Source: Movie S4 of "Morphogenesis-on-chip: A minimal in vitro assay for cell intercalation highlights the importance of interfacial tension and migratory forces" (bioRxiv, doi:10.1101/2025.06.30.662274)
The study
The authors confine small groups of cultured cells on adhesive micropatterns, aiming for groups of four, to study how cells exchange neighbours outside a whole tissue.

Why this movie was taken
It is part of a comparison of pattern designs for MDCK epithelial cells; this one is the full cross. The opening image shows the fluorescent pattern itself (fibronectin with labelled fibrinogen): an X with arrow-shaped ends, bright where cells can adhere. The time-lapse appears to be label-free phase contrast (not stated), so grey levels show cell outlines and contents, not a marker. No drug or genetic treatment is mentioned. Layout: 21 panels, each a separate pattern, one large at top left and 20 small. Panels may end at different times; a finished panel is black. The clock reads h:min, reaching 14:55 h in the large panel; the frame interval is not stated. Scale bars 20 µm.

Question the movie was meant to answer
How do MDCK cells arrange themselves and behave over time on this pattern, and how alike are the different panels?

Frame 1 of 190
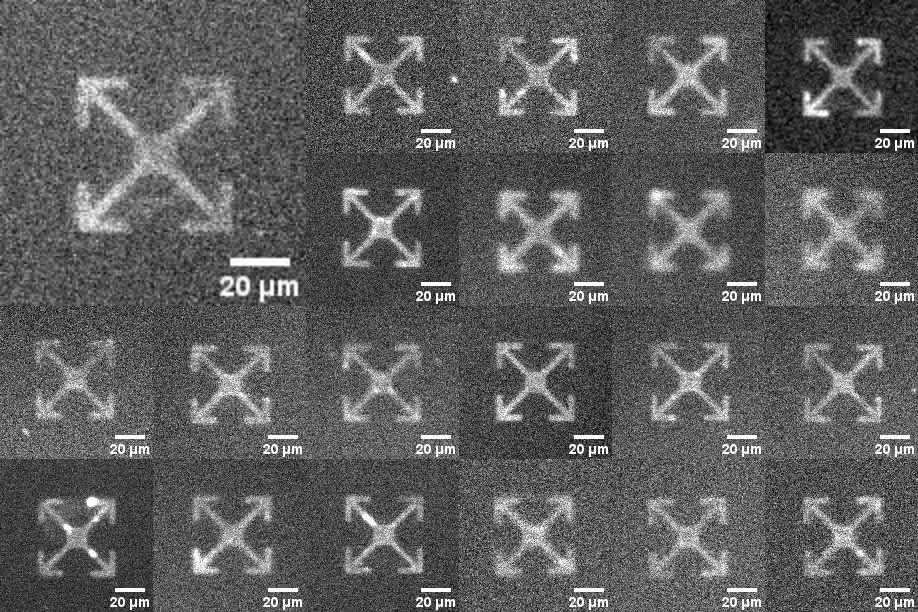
The system about to be filmed is a miniature epithelium: a few MDCK kidney cells held on an island of fibronectin. MDCK cells normally grip fibronectin through integrins, which link it to actin and let lamellipodia spread. E-cadherin joins neighbours into a cohesive sheet, while actomyosin puts tension on their junctions and free edges. In tissues, cells swap neighbours when a junction shrinks to a four-way vertex and a new one grows across it (a T1 transition). A group of four is the smallest that can do this, so the island isolates the process from surrounding tissue.

This frame shows only the ligand, before the cell time-lapse, so it says nothing yet about cell number or attachment. Each adhesive cross is about 50 µm wide, with four arms meeting at a centre and arrowheads offering extra grip at the corners. Four cells could each claim an arm, probably with their junctions over the non-adhesive gaps, but the continuous arms also give cells a track through the centre. The geometry is nearly identical in all 21 panels, although a few have bright patches, probably protein aggregates. Large differences in behaviour would therefore more likely come from cell number, division or motility than from pattern shape.

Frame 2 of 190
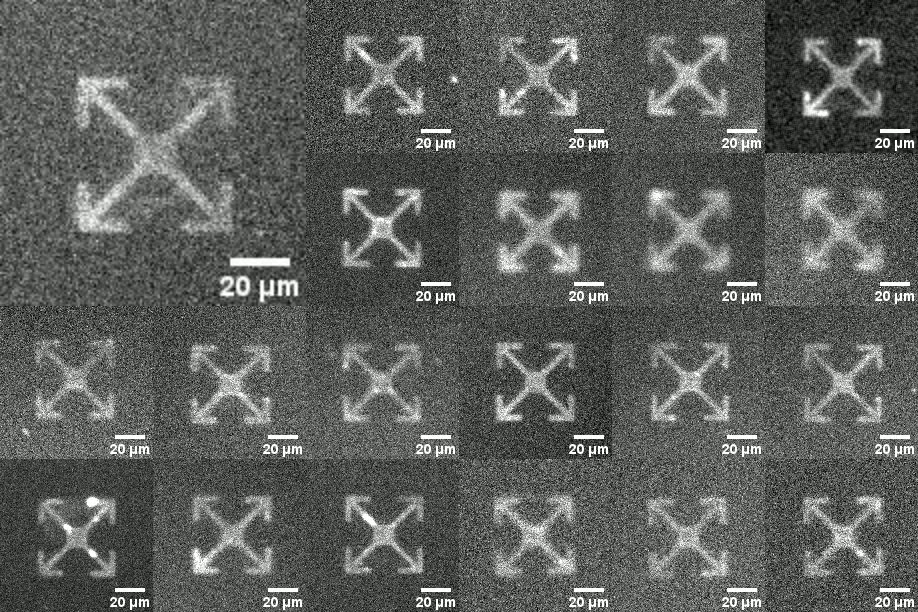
The cells are still out of view: this is the same image of the fibronectin and labelled fibrinogen islands, held on screen before the time-lapse, and no cross has changed in shape or brightness. Because it is most likely a repeated still rather than a second time point, it cannot show that the protein coat is stable, and it says nothing about how MDCK cells attach or spread. What it does fix is the starting condition: every group will meet the same continuous X, with its broadest patch of ligand where the arms meet and further grip at the arrowheads. That central patch matters for neighbour exchange, since a cell could hold on there instead of being confined to one arm. Whether cells do so has to wait for the first cell images.

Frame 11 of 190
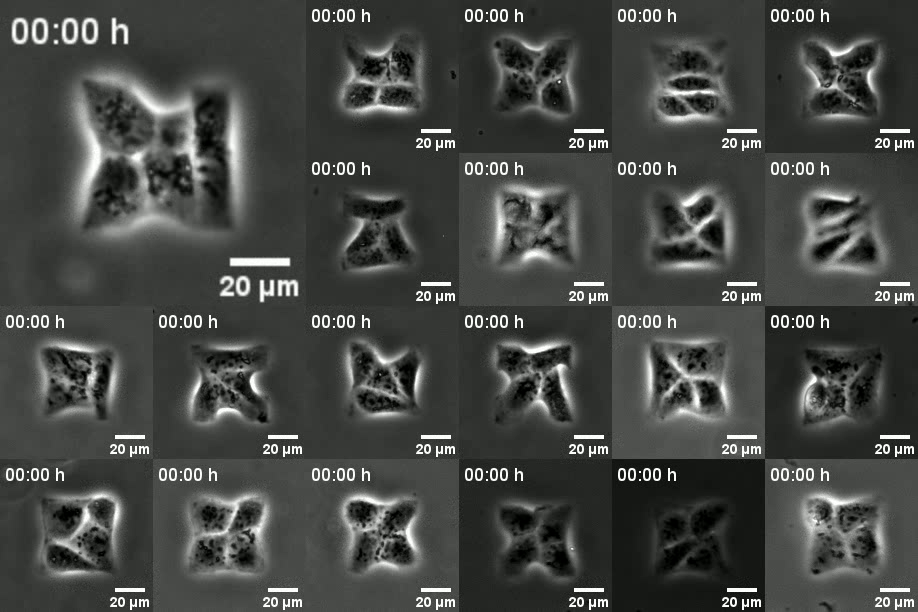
The MDCK cells are already attached, spread and joined into small cohesive sheets at 00:00 h, so adhesion and junction assembly happened before recording began. Each group covers nearly the whole footprint of its cross, bridging the non-adhesive gaps. Many free edges curve inward between arrowheads, as expected if contractile actomyosin cables pull between anchored corners; actin is not labelled here, so that is inferred.

The cells do not share the pattern uniformly. Several groups approximate one cell per arm, with junctions meeting near the centre. In others, a long cell spans a whole side and probably grips two arrowheads, leaving its neighbours to divide the rest. The large group has such a cell beside three others; its central cell keeps the nucleus and the dark granules well apart and so can look like two, but four is the better count. The one-cell-per-arm layout I suggested earlier is therefore only one of several starting states on the same ligand geometry. Cell number and attachment history may both contribute, and one time point cannot show whether these arrangements are stable or mid-exchange.

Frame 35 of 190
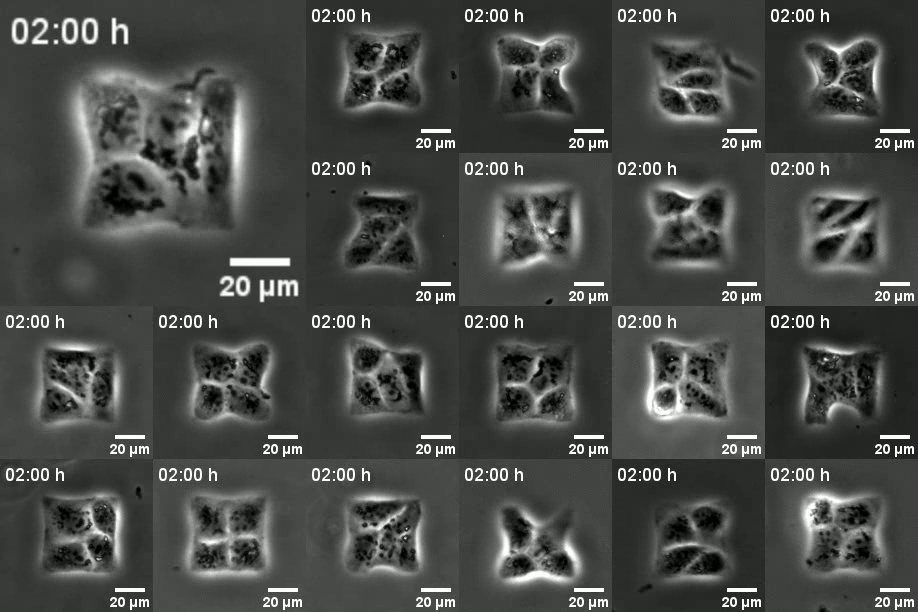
The MDCK groups are remodelling while staying cohesive, so the starting layouts were transient in many panels. Over two hours several groups fill their concave sides. In one third-row group, deep notches close by about 01:20 and the four cells settle one per arm. Protrusions at the edge probably gain ground on contractility there, though the deepening notches of other groups show that the balance can also go the other way.

Junctions move as well. A bottom-row group shifts from a slanted central junction to a nearly four-way meeting point, with its junctions over the non-adhesive gaps as predicted. A T1 passes through this geometry, but no completed exchange is clear yet. Other layouts persist: the large group keeps its long side-spanning cell, and one group remains as parallel, diagonally stretched cells.

In another third-row group, a corner cell rounds up from about 01:20 and turns bright. It may be entering mitosis or only losing its grip on the fibronectin; early death or extrusion could look similar.

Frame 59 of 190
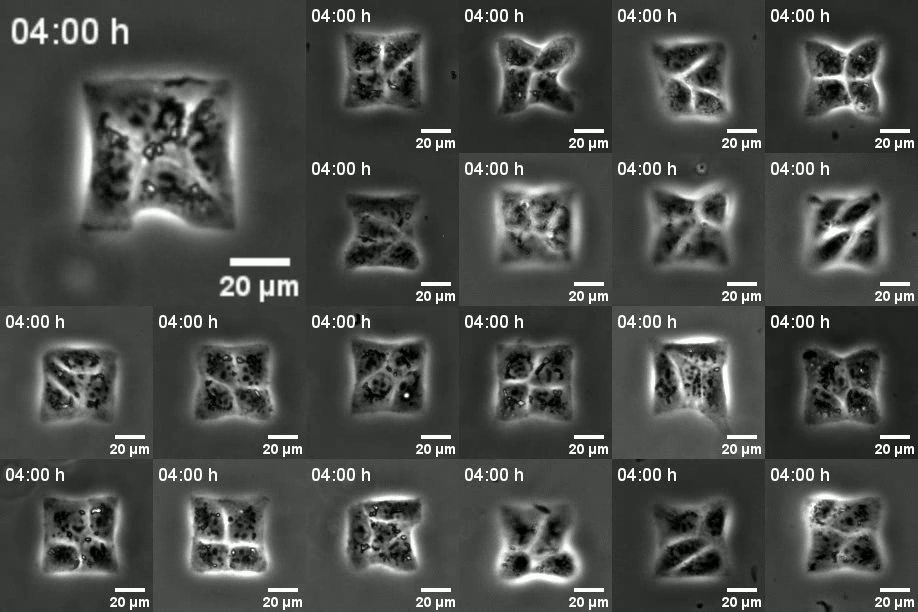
The MDCK cells are rearranging by moving round the cross together as well as by remodelling junctions. In the large group, the lower-left cell slides beneath its neighbours to line the bottom by 02:40 and reaches the side-spanning cell on the right, the upper-left cell extends down the left side, and the top cell's nucleus shifts left: a partial counterclockwise rotation to one cell per side by 04:00. Crawling polarised in a shared direction, with cadherin junctions transmitting the pull, is a likely cause. The fifth third-row group turns the other way: by 03:45 its upper-left cell spans the top while its lower-left cell stretches up the left side. Such turning can relocate cells without a T1.

Other groups settle toward one cell per arm, including the fourth in the top row, near four-way by 03:20; a deep notch in the last third-row group fills by 02:40. The diagonal group barely changes, so the same ligand supports both mobile and persistent layouts.

The rounded third-row cell flattens by about 02:20, roughly an hour after it began, with no shed body and still only four cells in the group, so neither extrusion nor division is supported; a temporary loss of grip is more likely. A bottom-row cell rounds similarly around 03:00–03:20, then flattens, again with no fifth cell.

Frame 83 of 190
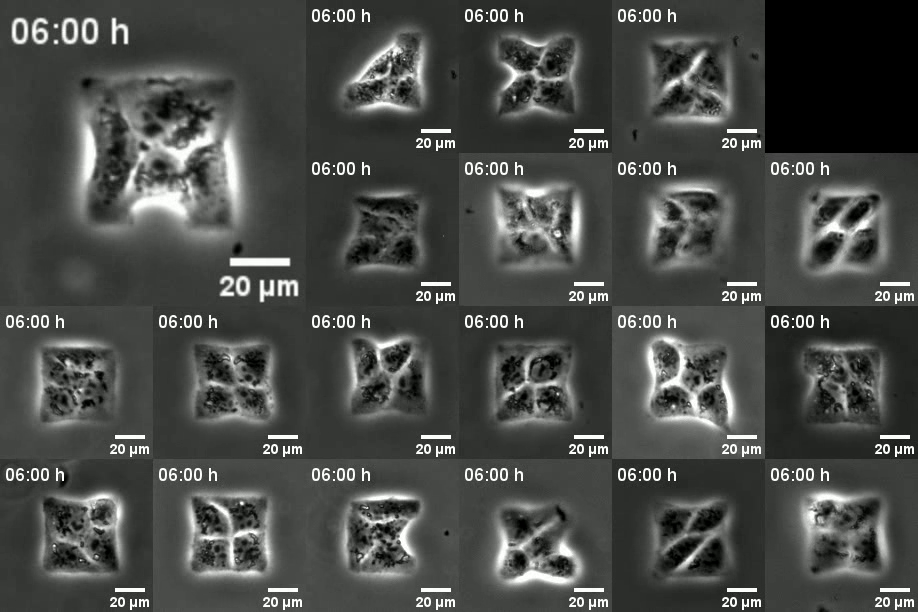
The MDCK groups keep remodelling, and some now briefly give up a corner and win it back. In the third small group of the second row, the upper-left cell withdraws from its arrowhead from about 04:40. By 05:20 the group is a slanted sheet held by three corners, and by 06:00 it has refilled the square. Contraction probably overcame adhesion there, then new protrusions regripped the fibronectin. The first top-row group has just lost its upper-left corner the same way, with its neighbours still joined.

Layouts convert in both directions. The fifth third-row group opens to one cell per arm by about 05:15, each cell now one arm further clockwise than at 01:00: the group has made roughly a quarter-turn. A bottom-row group instead becomes diagonally stretched, so that layout can arise late as well as persist. In the large group, the bottom cell draws toward the centre as its free edge arches deeper, while side cells hold the lower corners. Its counterclockwise turn has stopped and begins to undo itself: from about 05:30 the right cell's upper end drops as the top cell spreads over that corner. I cannot confirm a completed T1.

A bottom-row corner cell is rounded at 06:00, possibly entering mitosis. The black panel is simply a finished recording.

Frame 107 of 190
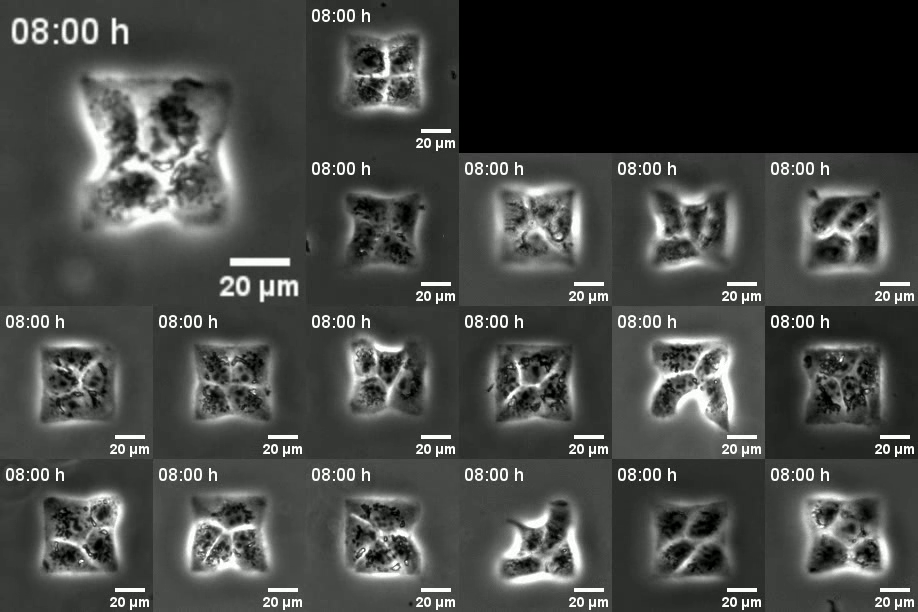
The MDCK groups keep exchanging positions without settling into one shared layout, and their turning is reversible. In the large group, the bottom cell slips into the lower-left corner while the left cell withdraws upward, giving roughly one cell per arm by about 07:15. This is clockwise, opposite to the earlier partial rotation, so the cells' shared polarity probably flipped or lost coordination.

The second bottom-row group now passes through the geometry of a T1. A contact of about 4 µm between its upper-left and lower-right cells shrinks to a four-way point near 07:20, and by 08:00 the other two cells share a new contact of about 6 µm as the upper-right cell spreads across the top. Contacts this short are near the limit of phase contrast, so it is not yet proven.

The first top-row group regains its lost corner by 07:00 and forms a nearly four-way junction that is still there at 08:00. Such a vertex is therefore not necessarily a fleeting T1 intermediate; in other epithelia too, such vertices can stall an exchange (PMC11500814).

Edge balance varies: a bottom-row notch fills by about 08:00, while in the fifth third-row group the lower edge retracts deeply from 07:40, leaving one cell stretched to its corner. The long-lived diagonal group partly reorganises, with its lower cells now side by side.

The bottom-row corner cell stayed compact for nearly two hours, longer than typical mitotic rounding, which weakens my division reading.

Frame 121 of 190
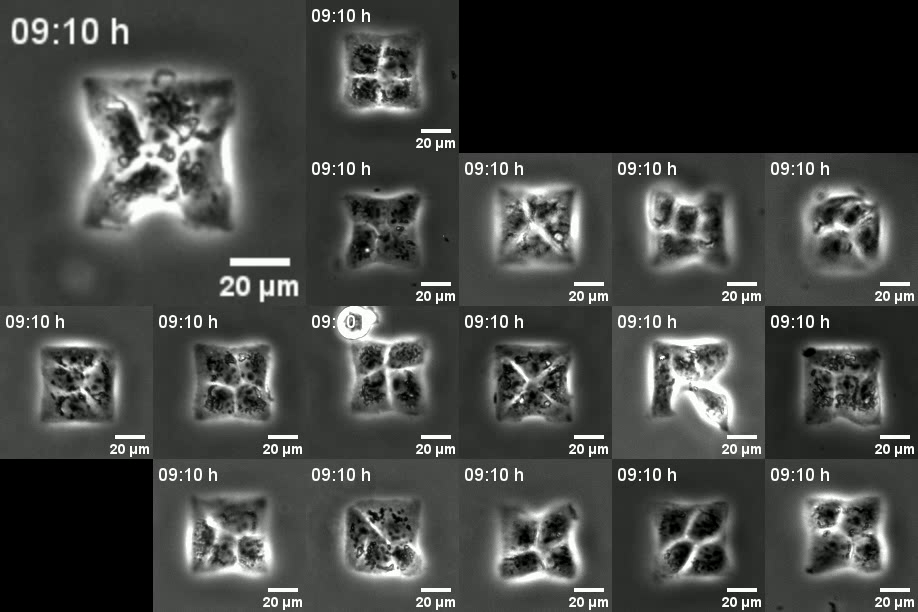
The MDCK groups are converging in several panels on four cells meeting near the centre, but in two different orientations. In the third third-row group, the upper notch closes by about 08:45 and the cells settle one per arm. A bottom-row group keeps its deep notch until about 09:00, then refills quickly, so protrusion can rapidly overtake edge contraction once a corner is regripped.

The second bottom-row group carries its exchange through. The new contact between its upper-right and lower-left cells lengthens to about 13 µm by 08:40, so the two cells that touched before are held apart, with three cells lined up beneath one that spans the top. I read this as a completed T1, with moderate confidence because the first contact was so short.

In the fourth third-row group, the central contact shrinks from about 11 µm at 08:00 to a nearly four-way vertex by about 09:10, but no new junction has clearly grown out. The group has also swung counterclockwise, so its junctions lie along the arms and its cells span the sides; an eighth of a turn is enough to convert one layout into the other.

Other groups remain unstable. In the fifth third-row group, the left side withdraws and then regains its corner, while the stretched cell holds on by a narrowed connection. In the large group, the lower edge arches again as the lower-left cell draws inward, after nearly two hours of one cell per arm.

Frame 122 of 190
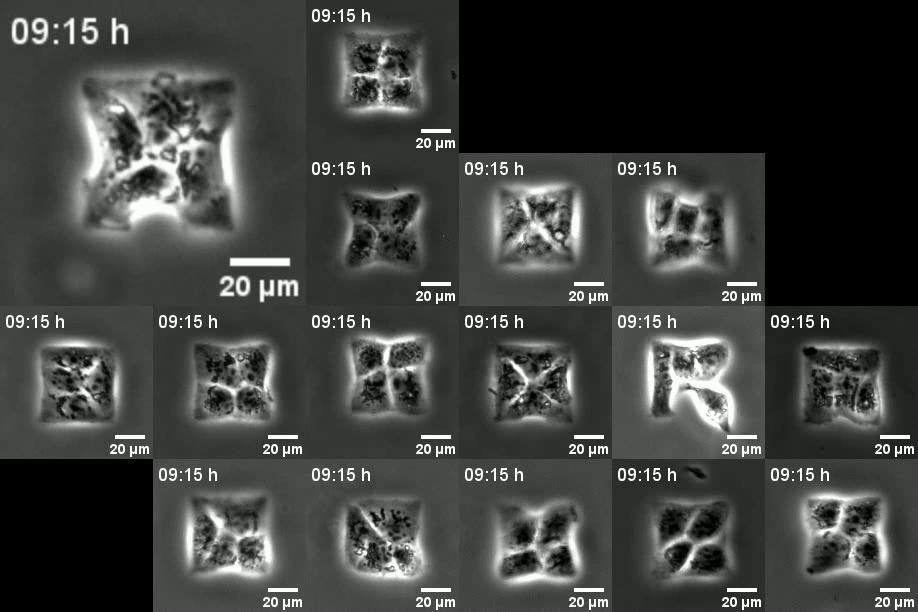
The MDCK groups mostly hold their arrangements over these five minutes, which fits junction remodelling that has taken tens of minutes to hours so far. In the fourth third-row group, the four cells still meet at or near one vertex, with no new junction clearly growing across it, so the possible T1 remains unfinished. In the fifth, the stretched cell stays joined to its neighbours by a thin connection while gripping its corner. Cell–cell adhesion and corner attachment are therefore both still holding against the pull, though phase contrast cannot show how much cadherin or actin remains in that bridge.

The clearest local change is in the last third-row group, where the lower-right cell gains a sharper oval outline. It may be contracting and thickening, possibly before rounding for division, but one frame cannot separate that from a brief shape change or a focus shift. The second-row group that disappears has reached the end of its recording; its cells were still attached.

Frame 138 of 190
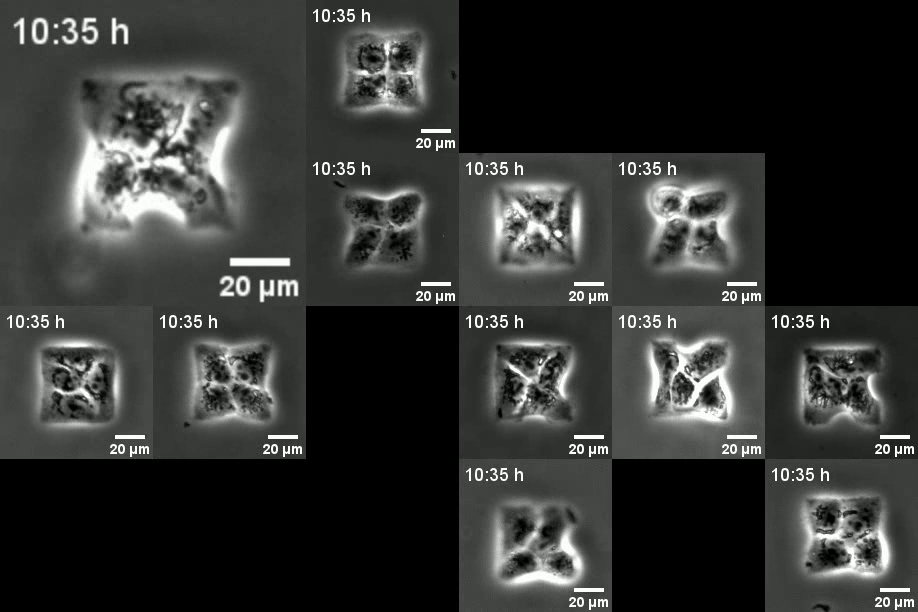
The large MDCK group makes its clearest turn so far, each cell moving one arm counterclockwise. From about 09:30 the left cell drops into the lower-left arm, the bottom cell slides to the lower right, the right cell climbs to the upper right and the top cell's contents shift to the upper left, giving one cell per arm again by 10:35 in new places. Coordinated crawling is again the likely cause, reversing the clockwise return of 04:00–08:00.

Other groups vary. The second third-row group still holds one cell per arm, with the neighbours it has had since about 02:00. The second bottom-row group returns from its top-spanning layout to one cell per arm by 09:55, its new contact shortening, and stays so until its recording ends; its diagonal neighbour stays diagonal to the end.

The fifth third-row group keeps its narrow bridge for about an hour, then the stretched cell broadens and the group draws back together by 10:35. Surviving cell–cell adhesion probably gave it a foothold for renewed spreading.

In the third second-row group, the upper-left cell rounds from about 10:10, possibly entering mitosis; no division is visible. The last third-row group's oval cell instead spreads as its right edge notches, weakening my pre-mitotic reading. In the fourth third-row group the right edge also retracts, and by 10:20 the shrunken central contact appears to reopen between the same two cells, a reversal known from other epithelia (PMC11500814).

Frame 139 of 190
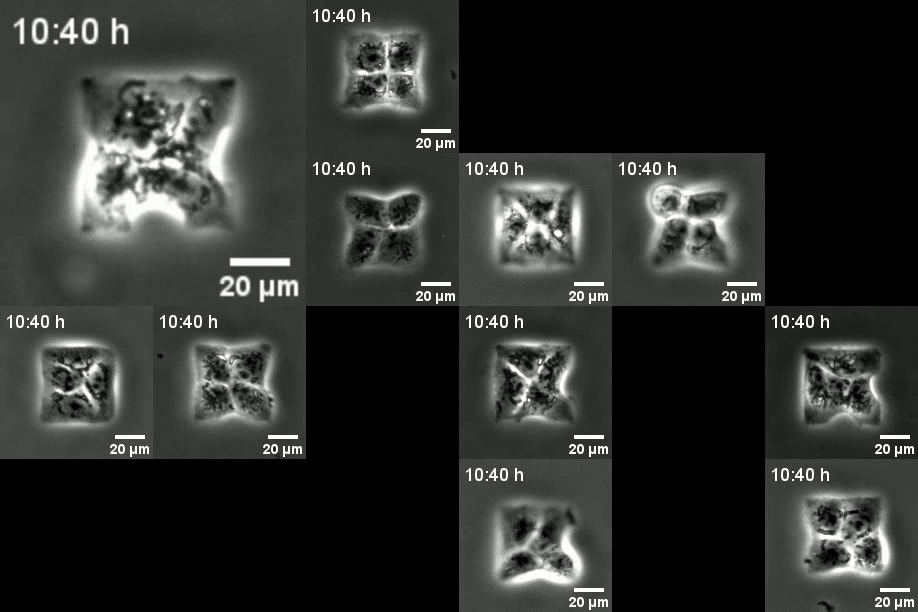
The MDCK groups hold their layouts over these five minutes, consistent with rearrangement over tens of minutes or longer. In the third second-row group, the upper-left cell stays rounded, about half an hour after it began, and remains in contact with its neighbours. That duration still fits mitosis, in which cells, MDCK among them, weaken their grip on the matrix while strengthening adhesion to adjacent cells (PMC10104879). No cleavage furrow or blebbing is visible, so neither division nor death is shown.

Two opposite layouts persist side by side: the first top-row group keeps one cell per arm, while the second second-row group keeps one cell per side, its junctions lying along the arms. Both may be mechanically balanced on the same cross. In the fourth third-row group, the cells meet at or near the same short central contact, with no new junction across it.

The fifth third-row recording has ended with its cells attached, so whether its regained cohesion lasted is unknown.

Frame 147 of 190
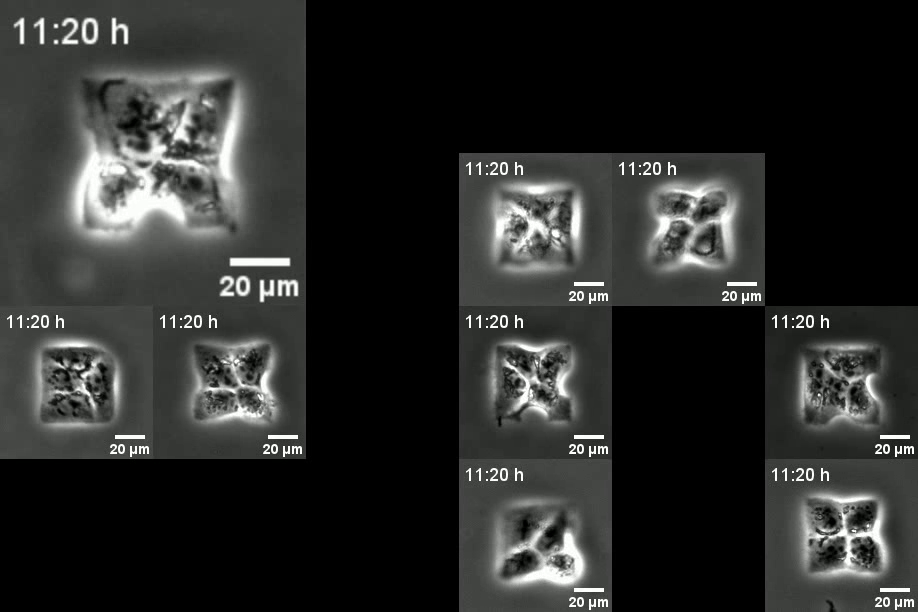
The MDCK groups keep redistributing their grip among the corners. In the third second-row group, the rounded cell respreads from about 11:05 and reoccupies its arm. Its roughly hour of rounding fits mitosis, but I still see only four cells, with no furrow or daughter pair. A temporary loss of adhesion, or a division that failed, remains possible.

The last bottom-row group brings its offset junctions into line as a near four-way vertex with one cell per arm by 11:15. Balanced junction tension and corner grip probably favour this arrangement. The large group, its quarter-turn finished, now also has one cell per arm and its right notch becomes shallower, probably through renewed spreading, although the lower arch persists.

In the fourth third-row group, the bottom cell's free edge instead arches inward from about 11:00, and its left end thins to a tapering process while the left cell still covers that corner. The top and bottom cells appear to share a short contact, roughly 5 µm, as they did before the vertex shrank, so the possible T1 has gone back rather than through.

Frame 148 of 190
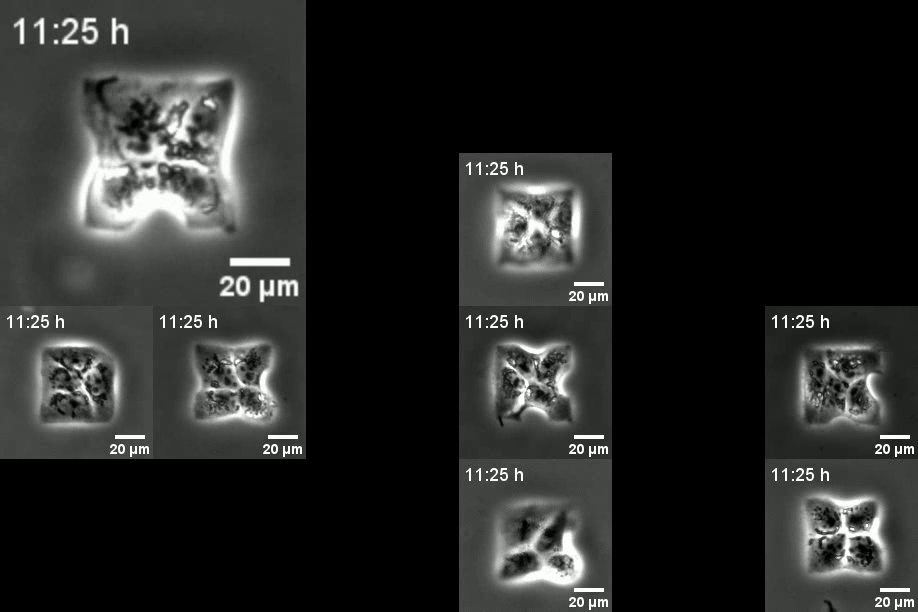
The MDCK groups mostly hold their arrangements over these five minutes, as expected if cell contacts and corner grip resist contractile tension for longer than one interval. The last bottom-row group keeps one cell per arm and its near four-way meeting point. The second second-row group still has one cell per side, so these opposite layouts continue to coexist on the same ligand geometry.

In the fourth third-row group, the lower-left process still reaches its corner below the notched edge. Its attachment survives, but there is neither clear refilling nor a traceable new junction to complete a T1. In the large group, the material inside the two lower cells shifts a little and the arch between them persists. The cells stay in place, so this is probably internal movement or a small change in thickness, not an exchange.

The third second-row recording has ended with four attached cells, leaving it unresolved whether the earlier rounding was a failed division or temporary detachment.

